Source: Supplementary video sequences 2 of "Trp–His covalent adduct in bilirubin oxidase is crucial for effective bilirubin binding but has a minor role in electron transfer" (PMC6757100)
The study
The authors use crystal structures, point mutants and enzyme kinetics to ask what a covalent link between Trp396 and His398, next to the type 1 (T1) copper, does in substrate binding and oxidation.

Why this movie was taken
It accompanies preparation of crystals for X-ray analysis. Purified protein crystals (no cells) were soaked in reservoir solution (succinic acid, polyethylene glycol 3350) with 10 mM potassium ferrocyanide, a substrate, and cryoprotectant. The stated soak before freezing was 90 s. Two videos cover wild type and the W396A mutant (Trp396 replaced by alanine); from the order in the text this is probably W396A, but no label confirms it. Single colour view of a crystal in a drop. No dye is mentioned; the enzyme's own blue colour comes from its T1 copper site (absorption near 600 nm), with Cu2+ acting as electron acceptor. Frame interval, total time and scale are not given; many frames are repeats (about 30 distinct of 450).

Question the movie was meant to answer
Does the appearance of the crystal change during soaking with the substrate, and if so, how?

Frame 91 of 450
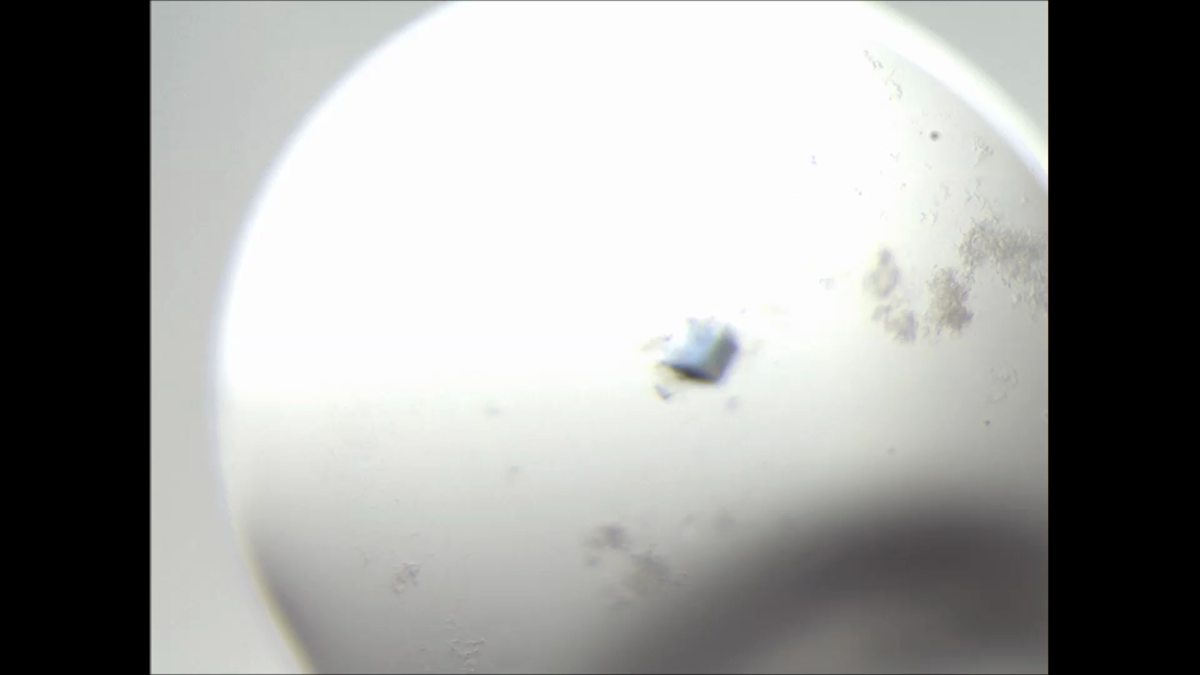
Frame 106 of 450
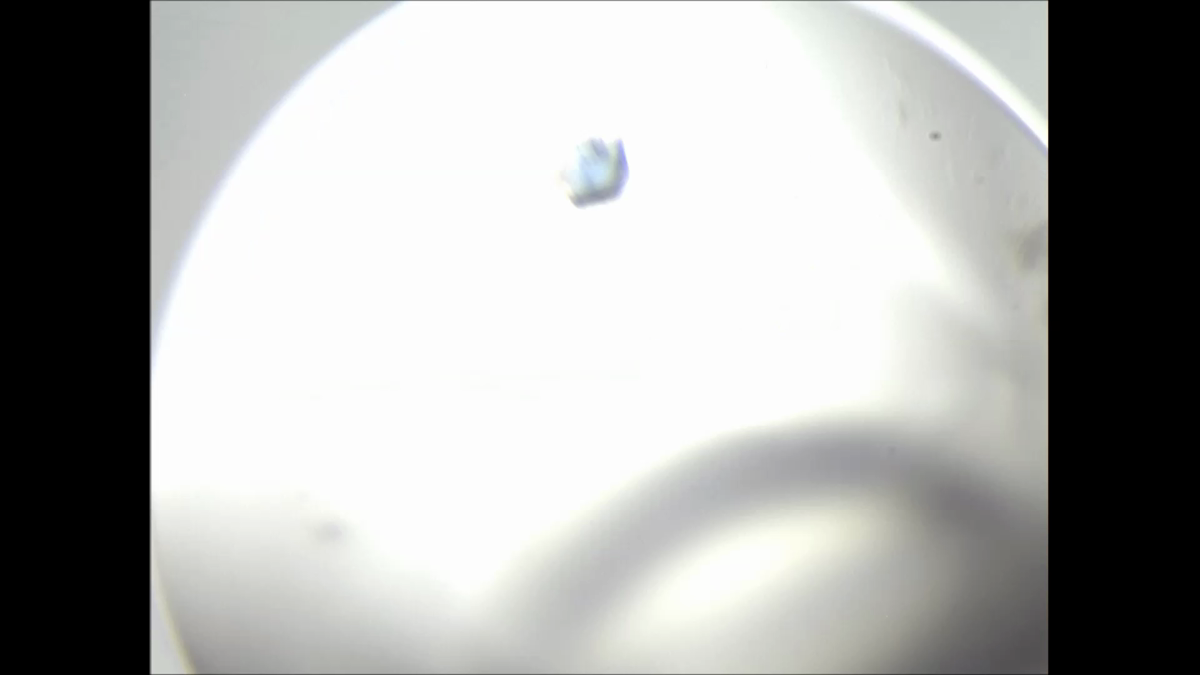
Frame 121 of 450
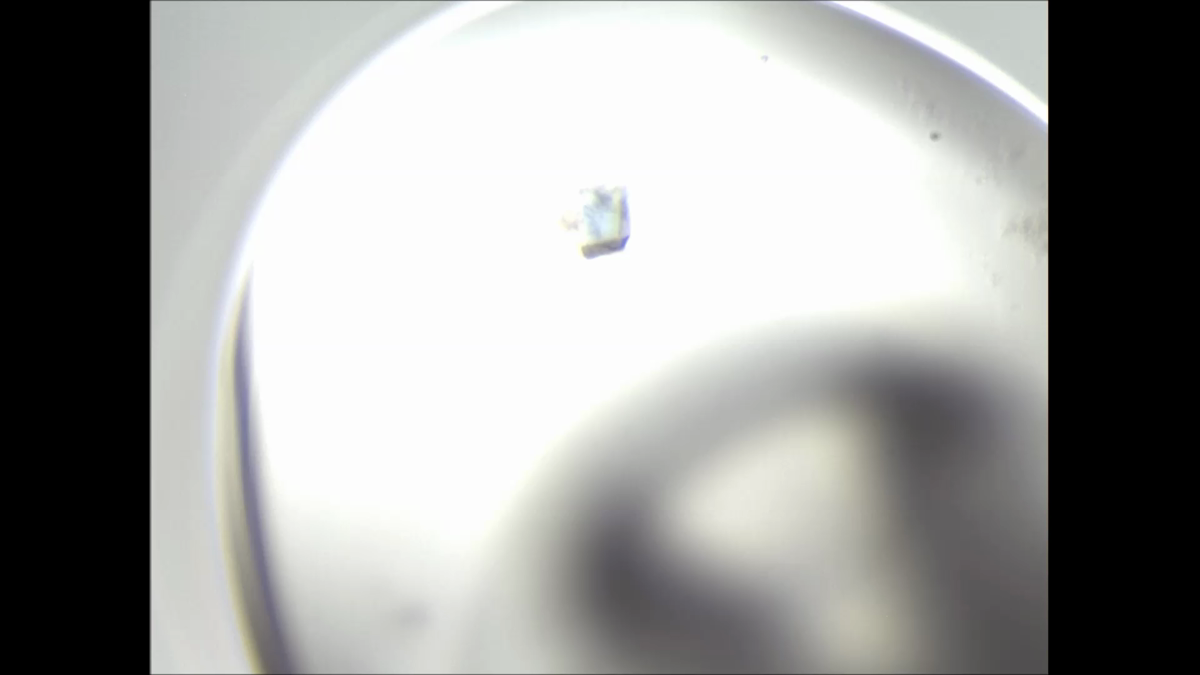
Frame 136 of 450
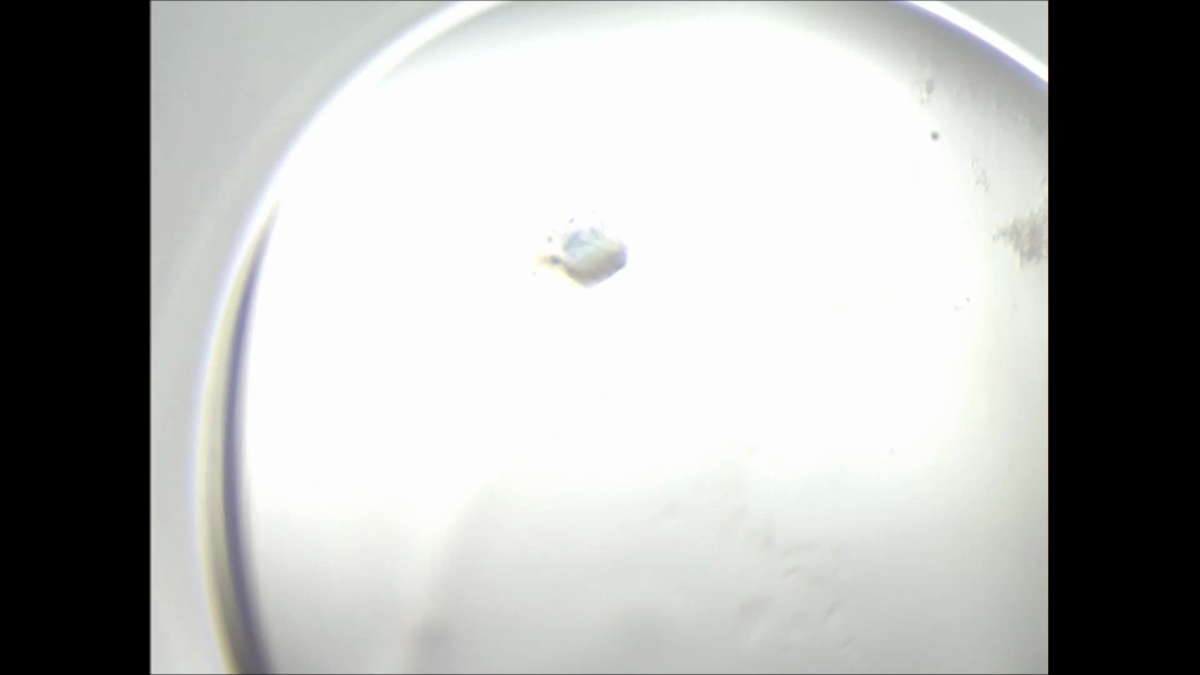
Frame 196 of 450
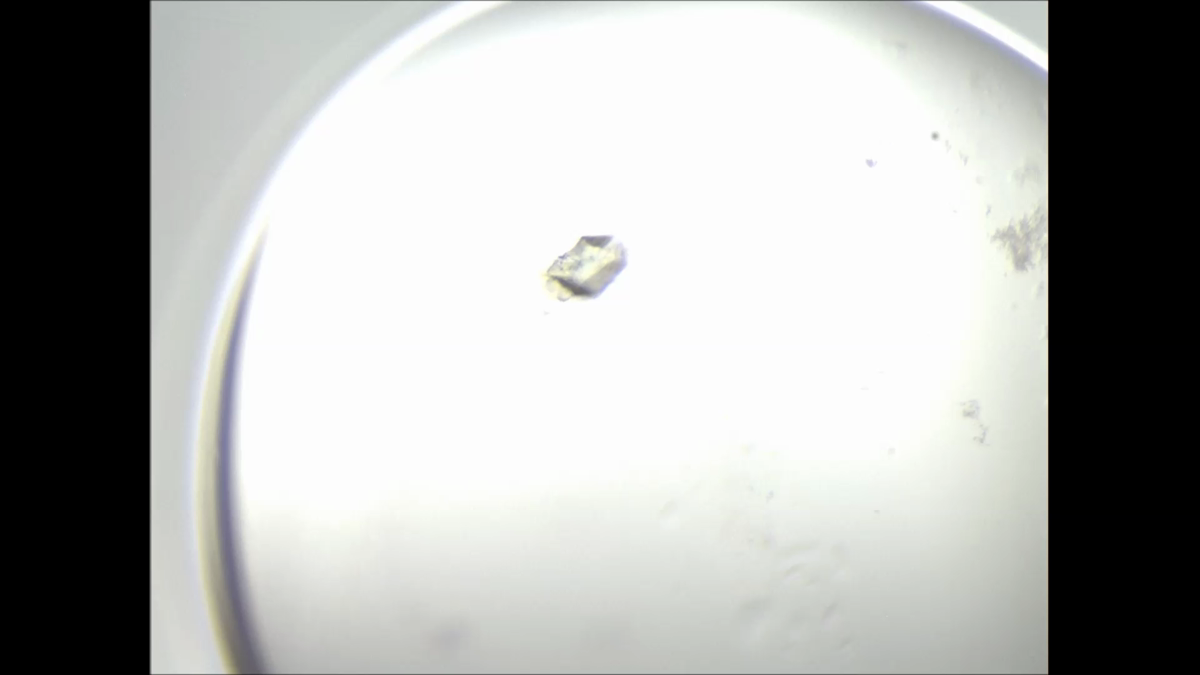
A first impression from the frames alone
The last oxidised T1 tint lies in the crystal's interior, suggesting an inward reduction front. Seen in frames: the tint is not lost evenly. At frame 121 the broad face keeps tint while the narrow side faces look neutral, at frame 136 one part stays tinted, and once the crystal is still the last flecks lie in the middle of the broad face. Known: small ions enter protein crystals through solvent channels, and densely packed copper sites can consume donor as it enters. Inference: ferrocyanide may be used up at the leading edge, so that reduced enzyme outside surrounds oxidised enzyme inside. A crystal frozen during this phase would hold mixed redox and substrate-occupancy states. The thicker centre gives a longer light path and could produce the same pattern.

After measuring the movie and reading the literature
Blue enzyme crystal bleaches from outside in
In one wild-type crystal of a blue copper enzyme given its substrate, colour left the rim first and a blue core shrank inwards over tens of seconds; in the mutant crystal of the assigned movie the same pattern is only hinted at.

First, what is missing. Crystal thickness, calibrated absorption and a series of sizes or donor concentrations cannot be had from these two movies, so the cause of the pattern is inferred. The pattern itself is clear in one of two crystals.

Oxidised T1 copper makes bilirubin oxidase blue; ferrocyanide bleaches it by donating an electron. The first reader proposed that bleaching moves inward. The assigned movie (W396A by the legend) supports this poorly. The crystal tumbles while most colour is lost; blue broad faces and grey sides at frames 121 and 136 are there, but pose and path length change with them. Once it is still, only two of six images (156, 171) show excess blue in the centre, by 0.041 and 0.021 hue OD. From 186 the excess is absent or reversed, and much of the centre is clipped. The late flecks are not the last oxidised enzyme.

The wild-type movie is the better test. The crystal is blue nearly to its edges just after the dropper arrives, then settles with a clear rim and blue core. After subtracting the final image, the core's half-maximum radius falls from 28.5 to 16.5 px. Pixels with equal starting density keep 8% of it near the rim but 57% deep inside at frame 275. This holds in 12 of 12 choices of baseline, channel and start image, and outer zones lead in 8 of 8 sectors, though unevenly. A thick centre alone cannot do this.

Is donor used up at the front? Fast consumption fits the profiles best (rms 0.022-0.033 for a thick crystal, 0.075 for a thin one), and also the time course (0.007-0.015). Linear diffusion fits worse on both. A saturable colour response without depletion comes close (0.042 and 0.014 at best) and some fits touch grid limits. By my calculation from the cell, the crystal holds about 8.6 mM enzyme and 34 mM copper against 10 mM donor outside, so depletion is expected. I put a consumption front at 0.7.

The paper reports change from blue to transparent but, in what I read and in Figs 3, 4 and S13, no spatial order. At about 2 s per image, WT colour is gone about 50-60 s after addition, before the stated 90 s freeze. The warning about mixed states concerns shorter soaks, not the deposited structure. Surface-first reaction in enzyme crystals is known (PMC8562667). What remains new is one visible example in this enzyme.

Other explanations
1. Thicker centre, uniform fractional loss. For: centre is optically denser. Against: equal-density pixels differ with depth in 12 of 12 analysis variants and 8 of 8 sectors. WT 0.03; cannot be excluded in the assigned movie.
2. Diffusion with colour loss proportional to local donor. For: also lags inside. Against: leaves too much rim colour (0.126-0.137) and a worse time course (0.018-0.021). 0.05.
3. Diffusion with a saturable colour response and negligible depletion. For: nearest rival, profile rms 0.042 at best, time course 0.014 at best, overlapping the thin-crystal consumption fit. Against: still worse at matched thickness, and donor does not exceed copper. 0.2.
4. Oxygen supply from outside: should leave a blue rim; opposite seen (inference). 0.05 as cause of the pattern.
5. Tumbling, refraction, clipping: account for much of the assigned movie's pattern, not for WT after 177.

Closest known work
Nearest: PMC8562667 (opened): substrate diffusion into beta-lactamase microcrystals, occupancy high at the surface and lagging in the centre, inferred from X-ray data on a millisecond scale with donor in large excess. Same: surface-first reaction of a crystal. Left as new: directly visible redox front over tens of seconds in one bilirubin oxidase crystal, with donor not in excess.
PMC9335323 (opened): blue copper nitrite reductase crystals turn colourless on T1 reduction; no spatial front in passages read.
PMC5544008 (opened): tyrosinase crystals photographed colouring on substrate soaking; no front in passages read.
PMC4428442 (opened): review; cites the 1969 crystal-size formula for diffusion limits, so the limit itself is old.
PMC6222248 (not opened, abstract): diffusion-to-capture in crystal growth.

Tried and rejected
Front mapping in the assigned movie after 186: no interior blue. Blue-pixel counts through tumbling: confounded by fringes and pose. The round outline in the WT crystal as the front: it persists in the last image, so it is fixed; all WT values are differences from a late image. First simulation returned nothing, rerun coarser. Slow-consumption constants gave poor fits. A WT against W396A rate comparison was not attempted: size and mixing differ.

